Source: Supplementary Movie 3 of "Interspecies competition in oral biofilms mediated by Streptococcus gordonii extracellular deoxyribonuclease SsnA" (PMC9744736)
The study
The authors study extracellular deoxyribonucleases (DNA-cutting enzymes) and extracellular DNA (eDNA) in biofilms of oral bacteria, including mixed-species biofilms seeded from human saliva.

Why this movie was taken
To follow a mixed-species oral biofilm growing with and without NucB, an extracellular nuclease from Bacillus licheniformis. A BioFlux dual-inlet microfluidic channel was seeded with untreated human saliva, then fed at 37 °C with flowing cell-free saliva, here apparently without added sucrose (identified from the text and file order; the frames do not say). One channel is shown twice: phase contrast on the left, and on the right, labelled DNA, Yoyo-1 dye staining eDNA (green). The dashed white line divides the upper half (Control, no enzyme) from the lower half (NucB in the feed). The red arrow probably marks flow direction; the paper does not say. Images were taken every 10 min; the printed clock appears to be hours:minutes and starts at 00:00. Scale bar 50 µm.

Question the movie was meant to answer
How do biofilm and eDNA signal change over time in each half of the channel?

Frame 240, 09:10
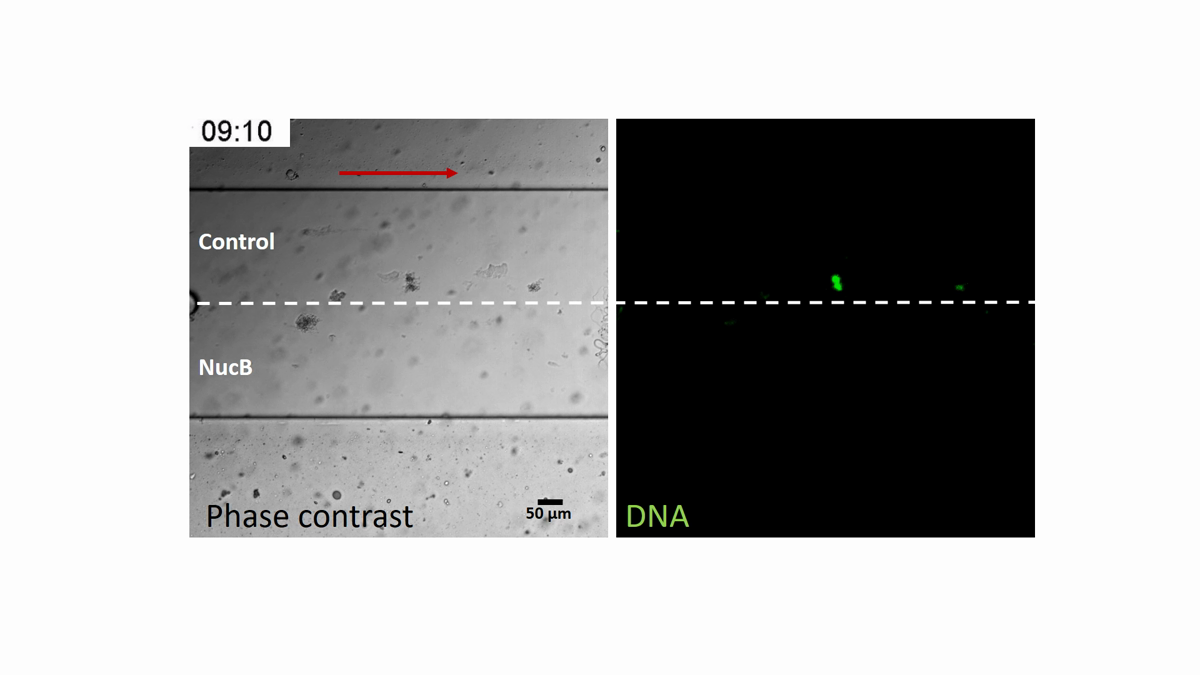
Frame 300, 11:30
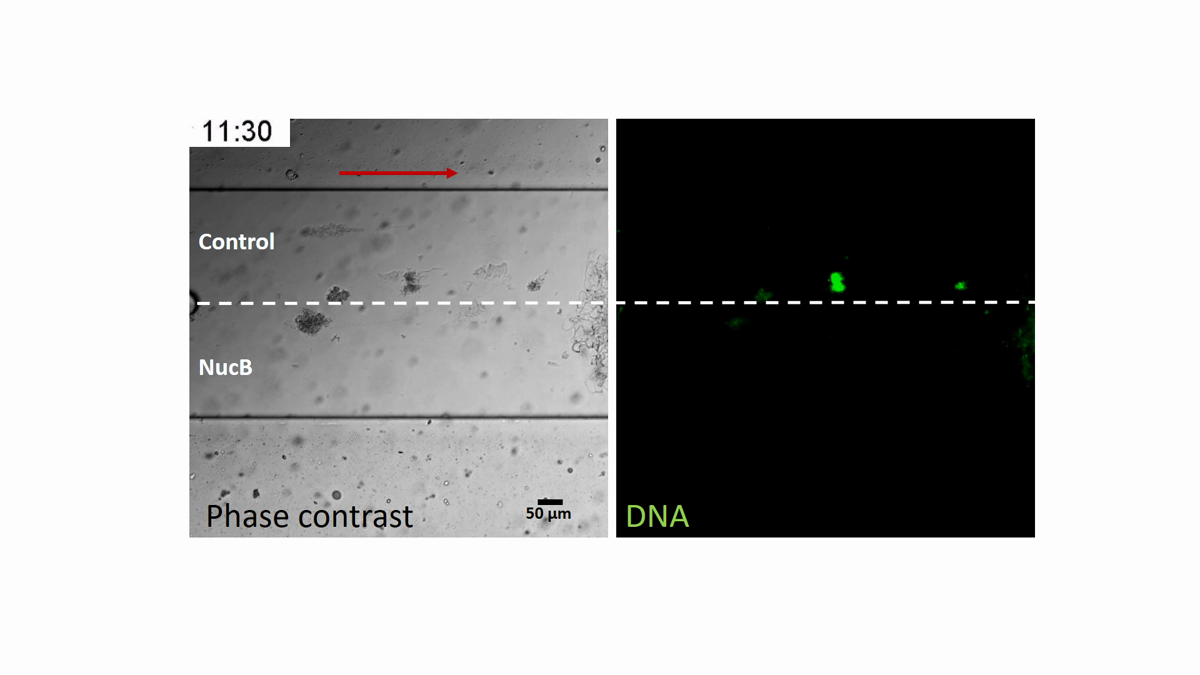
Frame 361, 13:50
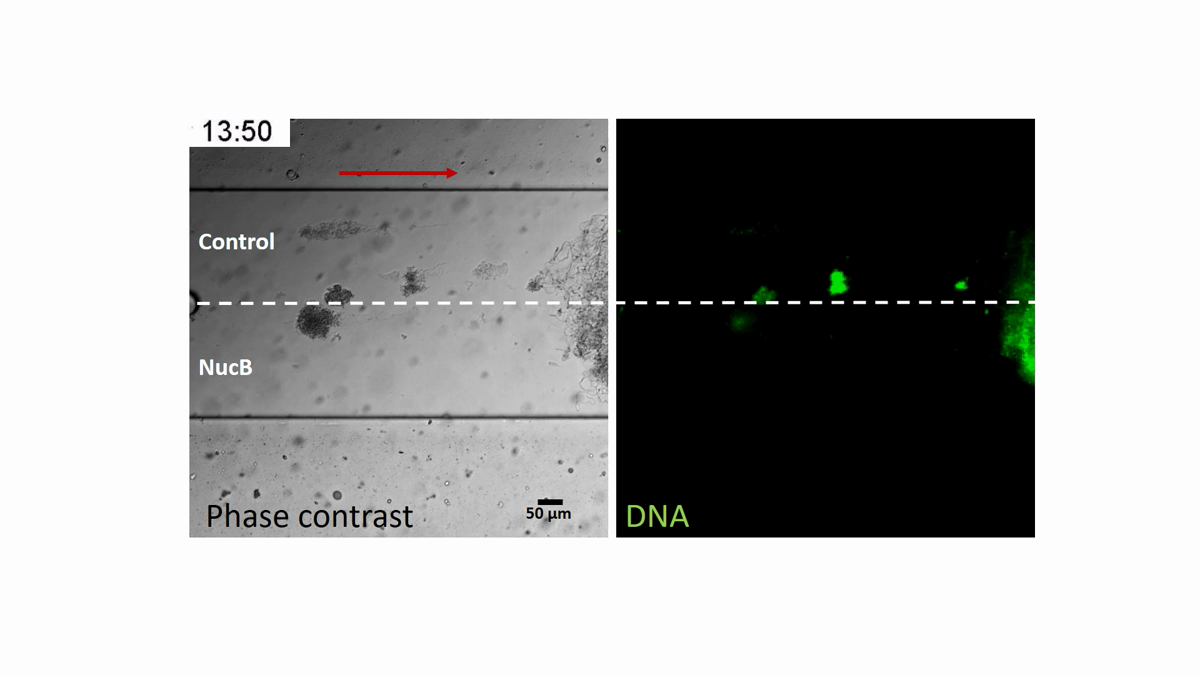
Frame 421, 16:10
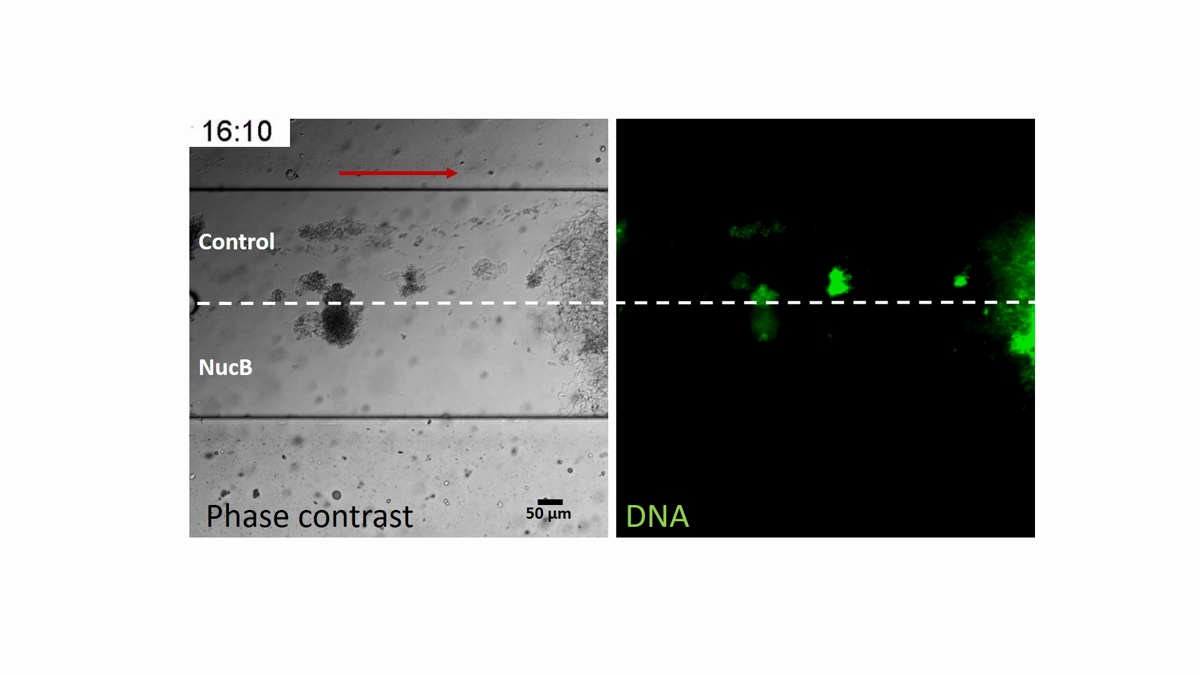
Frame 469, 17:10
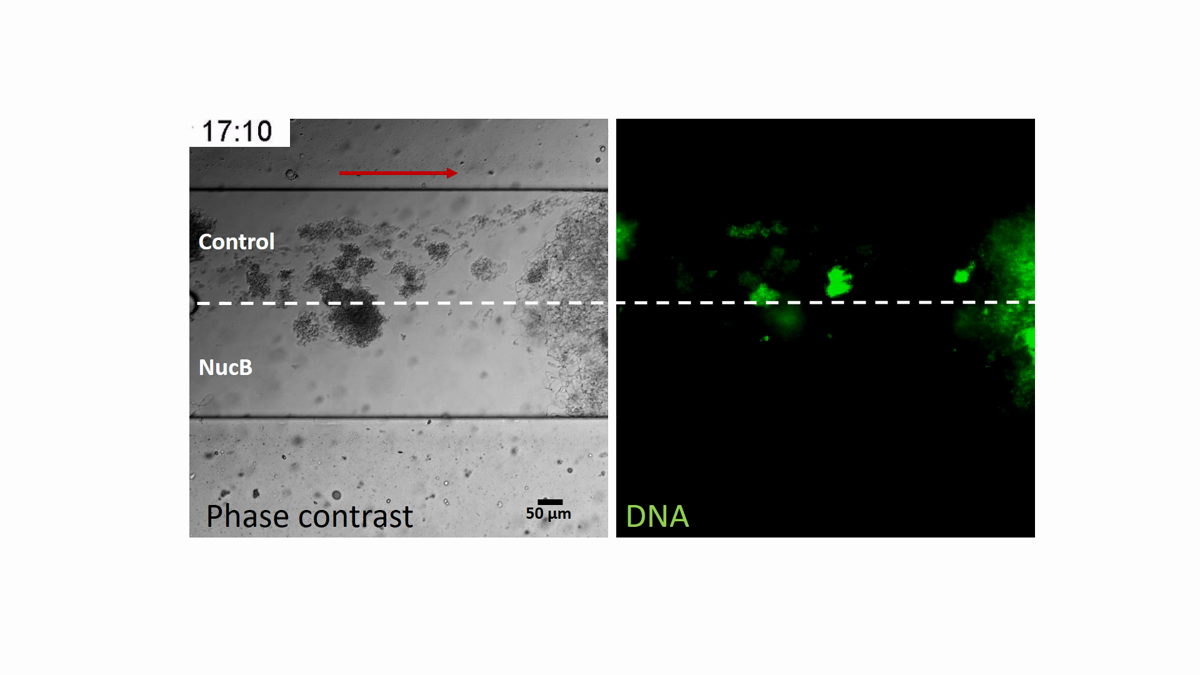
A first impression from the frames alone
A trail of attached fragments slants toward the upper wall, suggesting that the biofilm has redirected the flow. Seen: after the stained clump passes at 14:50, small bodies persist in a line that angles from the upper control streak toward the upper wall beside the downstream mass. The small downstream clump and fine strands at the first control clump also appear to lean that way. Known: flow runs around obstructions in a laminar channel. Inference: the downstream mass, begun largely in the NucB half, pushes flow into the remaining control-side gap, so the deposit records the flow path. If so, the stream boundary may no longer lie on the dashed line and NucB could reach nominal control biofilm, a serious problem for late comparisons.

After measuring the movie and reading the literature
Shed biofilm fragments may trace deflected flow
In one event in one channel, a slanting line of stuck biofilm fragments appeared within a 10-minute interval as a clump disappeared; the slant fits flow squeezing past a large biofilm downstream, but no flow was imaged and nothing shows that the enzyme stream crossed into the untreated half.

The question is whether fragments in the control half record flow pushed aside by biofilm downstream, and whether enzyme could then reach control biofilm. The decisive test, tracer beads or dye in one inlet, cannot be run on these movies. Everything rests on one event in one channel; 0 of 3 other movies has the same arrangement.

The trail is real. At 14:50 a stained clump sits at the end of the upper control streak; at 15:00 it is gone and small bodies line a path toward the upper wall. The sites were blank in five of five earlier frames tested, with drift at most 0.1 px. Twenty bodies persisted, against none between two earlier windows; 16 form a chain rising 12 degrees (9.5 to 15.1) over about 300 um. A scratch or slow growth is ruled out. That the clump shed them is inferred; small bodies upstream allow a wider burst of debris.

Meanwhile a filamentous mass grew from the lower-middle of the right edge to within about 15-20 px of the upper wall. A rough flow model gives -1.5 degrees without it and an upward slope in 12 of 12 settings with it, 3.5 to 11.4 degrees. A control strand also steepens, from about 10 to 30 degrees, though tracing was noisy. Local deflection is the best explanation (about 65%).

Several measurements go against it. Only 2 of 12 model settings reach the measured interval. The chain does not steepen toward the gap. The control thread stayed near 4-8 degrees as the mass grew, and the streak leaned 3-4 degrees beforehand. One clump's tail leaned before the mass was visible. Two Movie 1 half-field fits reached -13 degrees without a mass. Earlier model masks from texture gave unstable signs and were replaced by hand outlines.

The stronger claim does not follow. The model gives an upward trail in six of six settings where the boundary bends toward the lower wall, and in six of six where it moves up or stays. Strands in the NucB half disagree. NucB reaching control biofilm is neither shown nor excluded.

The passages read in the paper, with Figs 7 and 8 and the supplement, do not mention it. Flocs that stick and shear, flow-aligned streamers and bent streamlines are known. What is left is one new case and a methods caution.

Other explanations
1. Scratch or slow growth along an existing line: about 2%. No contrast at the sites in 5 of 5 earlier frames tested and all bodies appear in one interval.

2. Fragments from a wider burst of upstream debris, not this clump: about 25%. For: new small bodies already lie upstream at y about 240-250, some in the 14:50 image, and the trail is far less stained than the clump. They could still mark a flow path.

3. Slant not caused by the visible mass (upstream clumps, unequal inlet flow, out-of-frame biofilm, sideways rolling): about 30%. For: upward lean before the mass, flat control thread, 10 of 12 model slopes below the measured interval, and -12.5 to -13.5 deg half-field bands in Movie 1 without a mass. Against: modelled upstream clumps alone give -1.5 deg.

4. Flow splitting around the mass with no upward shift of the boundary: about 45%, not excluded; it predicts an upward trail in 6 of 6 open-gap settings. Evidence from strands in the NucB half is contradictory: upward in 5 of 7 frames in a check (-23 to +13 deg; late frames 4 of 5) and in 5 of 7 frames from 344 to 383 in a check (-7 to +21), with different methods disagreeing on the same frame.

Rivals 2 and 4 can hold together with local deflection, so percentages do not add to 100.

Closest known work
Nearest paper opened: PMC4538384 (keyword passages). Same: drifting bacterial flocs stick and are sheared by low Reynolds number flow within about a second, later clogging the device. Differs: micropillars and streamers, not a trail of separate fragments.

PMC11735801 (opened by keyword): flow-aligned streamers and simulated streamlines bending around a microcolony. Differs: one inlet, no mass spanning the channel, no shed trail.

PMC6637047 (search opening only, not opened): microcolonies break off and seed biofilm downstream.

PMC9744736: the source paper, opened by keyword.

What is left as new: one fragment trail slanting toward the remaining gap in a two-inlet assay, and the unproved caution about its stream boundary. Searches for biofilm displacing a two-inlet boundary and for preferential flow paths returned no direct match; PMC3600445, tried as a lead, was not available.

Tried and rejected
RANSAC and all-body line fits over the whole upper region mixed in growth of the mass (-46 to +14 deg; all-body bootstrap -11.6 to +1.4); repeated with the mass excluded.

The texture-based front returned the wall as its top edge, so it was discarded. Texture-based model masks gave trail and strand angles of opposite sign between nearby frames, including a late trail bending downward (frames 395 and 421); I judged the masks faulty because they caught the wall and illumination, and replaced them with hand-traced outlines, which is a choice that could favour the hypothesis.

Principal-axis strand angles were corrupted by clump edges, with some values of opposite sign to the ridge trace; the ridge tracer also switched strands.

NucB-half strands could not decide the boundary's direction. The lean of the small downstream clump was dropped, since it precedes the visible mass.

